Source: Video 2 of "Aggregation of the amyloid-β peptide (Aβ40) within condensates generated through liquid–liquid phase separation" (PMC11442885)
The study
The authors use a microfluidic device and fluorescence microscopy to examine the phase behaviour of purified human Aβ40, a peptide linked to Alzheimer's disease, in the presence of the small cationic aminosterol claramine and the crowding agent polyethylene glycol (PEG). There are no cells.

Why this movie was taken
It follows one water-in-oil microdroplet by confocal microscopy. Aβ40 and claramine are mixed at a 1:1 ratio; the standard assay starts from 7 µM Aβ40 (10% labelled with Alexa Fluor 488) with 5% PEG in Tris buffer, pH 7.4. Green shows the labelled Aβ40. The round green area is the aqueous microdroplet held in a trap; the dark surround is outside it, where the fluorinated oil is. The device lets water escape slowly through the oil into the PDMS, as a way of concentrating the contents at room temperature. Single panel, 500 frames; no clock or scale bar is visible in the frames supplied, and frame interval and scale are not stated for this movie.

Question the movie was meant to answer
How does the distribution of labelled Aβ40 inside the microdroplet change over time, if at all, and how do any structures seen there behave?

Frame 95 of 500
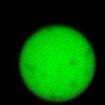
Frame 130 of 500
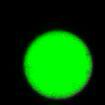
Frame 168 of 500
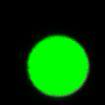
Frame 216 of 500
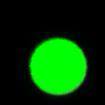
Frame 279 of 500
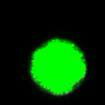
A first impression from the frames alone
The section ends with much less Aβ40 signal than its concentration history predicts. Seen: at frame 95 the mixed solution, roughly 2.3-fold concentrated by the spherical estimate, is already near the display ceiling. The whole droplet then saturates as it shrinks to about five times the starting concentration. By frame 500 the diameter is unchanged, yet most peptide-rich domains look dimmer than the mixed solution at frame 95, and the gaps are darker still. Demixing should redistribute labelled peptide, not remove it, so the section mean should stay high. Early brightening tracked shrinkage, so bleaching was then weak or hidden. Inference: the deficit may reflect self-quenching in a dense phase, peptide settling or spreading out of this plane, or bleaching that now shows because trapped domains no longer exchange peptide with unilluminated volume. In the last case the dimming itself would report slowed exchange. Changed gain or slow focal drift are the ordinary alternatives.

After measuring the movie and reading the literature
Labelled peptide droplet fades after demixing
In one droplet, after the peptide separates into blobs, the imaged slice fades to about half the brightness it had when evenly mixed; dye bleaching under repeated imaging is the likeliest single cause, but the movie cannot prove it.

The deciding tests (laser off, z-stack, lifetime, recovery after bleaching) are not in the files, so the fade is seen and its cause is not tested.

As this droplet loses water, labelled peptide brightens, saturates the display, and separates into peptide-rich blobs and darker gaps. The slice then ends dimmer than the earlier mixed solution: mean 111 against 224 near frame 95, with 5% of late pixels above the earlier mean. That is confirmed for one droplet. The section edge is flat over the last hundred frames while the mean falls by about a third.

How much is missing is uncertain. Frames 115-285 are largely clipped, and recovering the hidden brightness failed its own test. The fivefold concentration assumes a sphere; a 50 um resist and the paper's droplet sizes suggest flattening, nearer threefold, if this droplet is similar.

All 7 of 13 tracked domains that never clip end dimmer, one on an unreliable track; gaps fade too. Among six reliable domains, five keep their area. Steady bleaching explains this most simply, and quenching confined to blobs explains it less well.

Several measurements speak against simple bleaching. Those six domains fade at 0.34-0.62% per frame, not at one rate, and the rate changes with time. The near-perfect exponential of the whole section is partly produced by clipping: unclipped pixels fit it much less cleanly. The same rate should have removed a third of the signal by frame 95, but intensity times spherical volume stayed at 1.01-1.13. A clipped black level could hide that loss, but edge shapes do not favour one large enough.

Some peptide does move: domains shift unevenly, one shrinks by half, and a bright arc appears at the rim near frame 491. Plane changes therefore remain a serious rival, and quenching or a smooth laser change cannot be excluded.

The proposal that fading exposes arrested exchange is not supported. One-photon light crosses the whole depth, so little unilluminated peptide should remain to be exchanged (established optics); exchange was not measured.

In the one other movie, signal rises by over half at nearly fixed size before it falls, and dims earlier during shrinkage. Brightness in this assay is not a reliable count of peptide.

The text and Figs 1-5 do not discuss the loss; Supplementary Fig. 1 could not be opened. Exponential bleaching is textbook and Alexa-488-Abeta quenching on aggregation is known. I judge this a real signal loss, probably of ordinary imaging origin (bleaching about 0.45, plane changes about 0.25).

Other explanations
1. Peptide leaving the plane by rearrangement, settling, wetting or small focus drift: about 0.25 as main cause. For: unequal domain rates; non-uniform shifts of 1-4 px; domain 11 shrinks by half and domain 2 fades mainly after f450; a bright arc appears at the rim between f488 and f491; Video 1's rise and fall. Against: 5 of 6 reliable unclipped domains keep their area; flat section edge; only 7% of registered pixels brighten by more than 5% at f495. A flat edge cannot exclude a small focus shift near the equator.

2. Dye quenching as peptide condenses or becomes amyloid: about 0.15. For: fully labelled Alexa-488 Abeta42 dims on aggregation (PMC8836192); fibrils form in these condensates; unequal domain rates. Against: gaps fade too; 10% label gives mean dye of about 3-4 uM, below the >0.5 mM onset for FITC, although calcein quenched from 10 uM.

3. Smooth laser or gain change: about 0.10. No step over f310-490; unequal domain rates argue against it as the only cause.

4. Slowed exchange exposed by bleaching: about 0.05.

Separate from cause, the prediction is probably too high: a 50 um resist and Fig. 2A droplets of roughly 135 um shrinking to 70 um imply flattening if this droplet is similar; its scale is not stated.

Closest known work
Nearest opened: PMC7871415, which treats exponential loss of mean signal in time-lapse imaging as photobleaching. Same kind of decay; different sample, and here the domains do not share one rate.
PMC9269098 (opened): fluorescence loss reports condensate exchange when bleaching is local; here illumination covers the droplet.
PMC8836192 (opened): Alexa488-Abeta42 (S8C) quenched on aggregation; fully labelled, bulk, no condensates.
PMC7895399 (opened): self-quenching against concentration for three other dyes.
PMC11076612 (opened, a check, selected passages): same group, alpha-synuclein with claramine in shrinking droplets, with FRAP; no whole-section fading in the passages read.
PMC13645380 (abstract only): limits on condensate exchange from FRAP.
Left as new: only the measured fade in this one droplet; no new mechanism.

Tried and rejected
Recovering clipped brightness from edge profiles: failed blind tests at 60% clipping, -12 to -22% (free width) and +22 to +59% (fixed width). Halo outside the droplet as an unclipped proxy: confused by compression and blur. Registered pixel ratios: medians 0.78-0.98 by level, IQR 0.70-0.96, correlation 0.80 at f495; the dimmest pixels are misregistered. Clipped black level from edge shape: weakly prefers 27 to 0, not decisive. My earlier reading that all domains fade at a common rate, with a clean exponential as proof: withdrawn after unclipped re-tracking. Repeated frames: none. Rim as the sink: rim octants mostly fall, apart from the thin late arc.

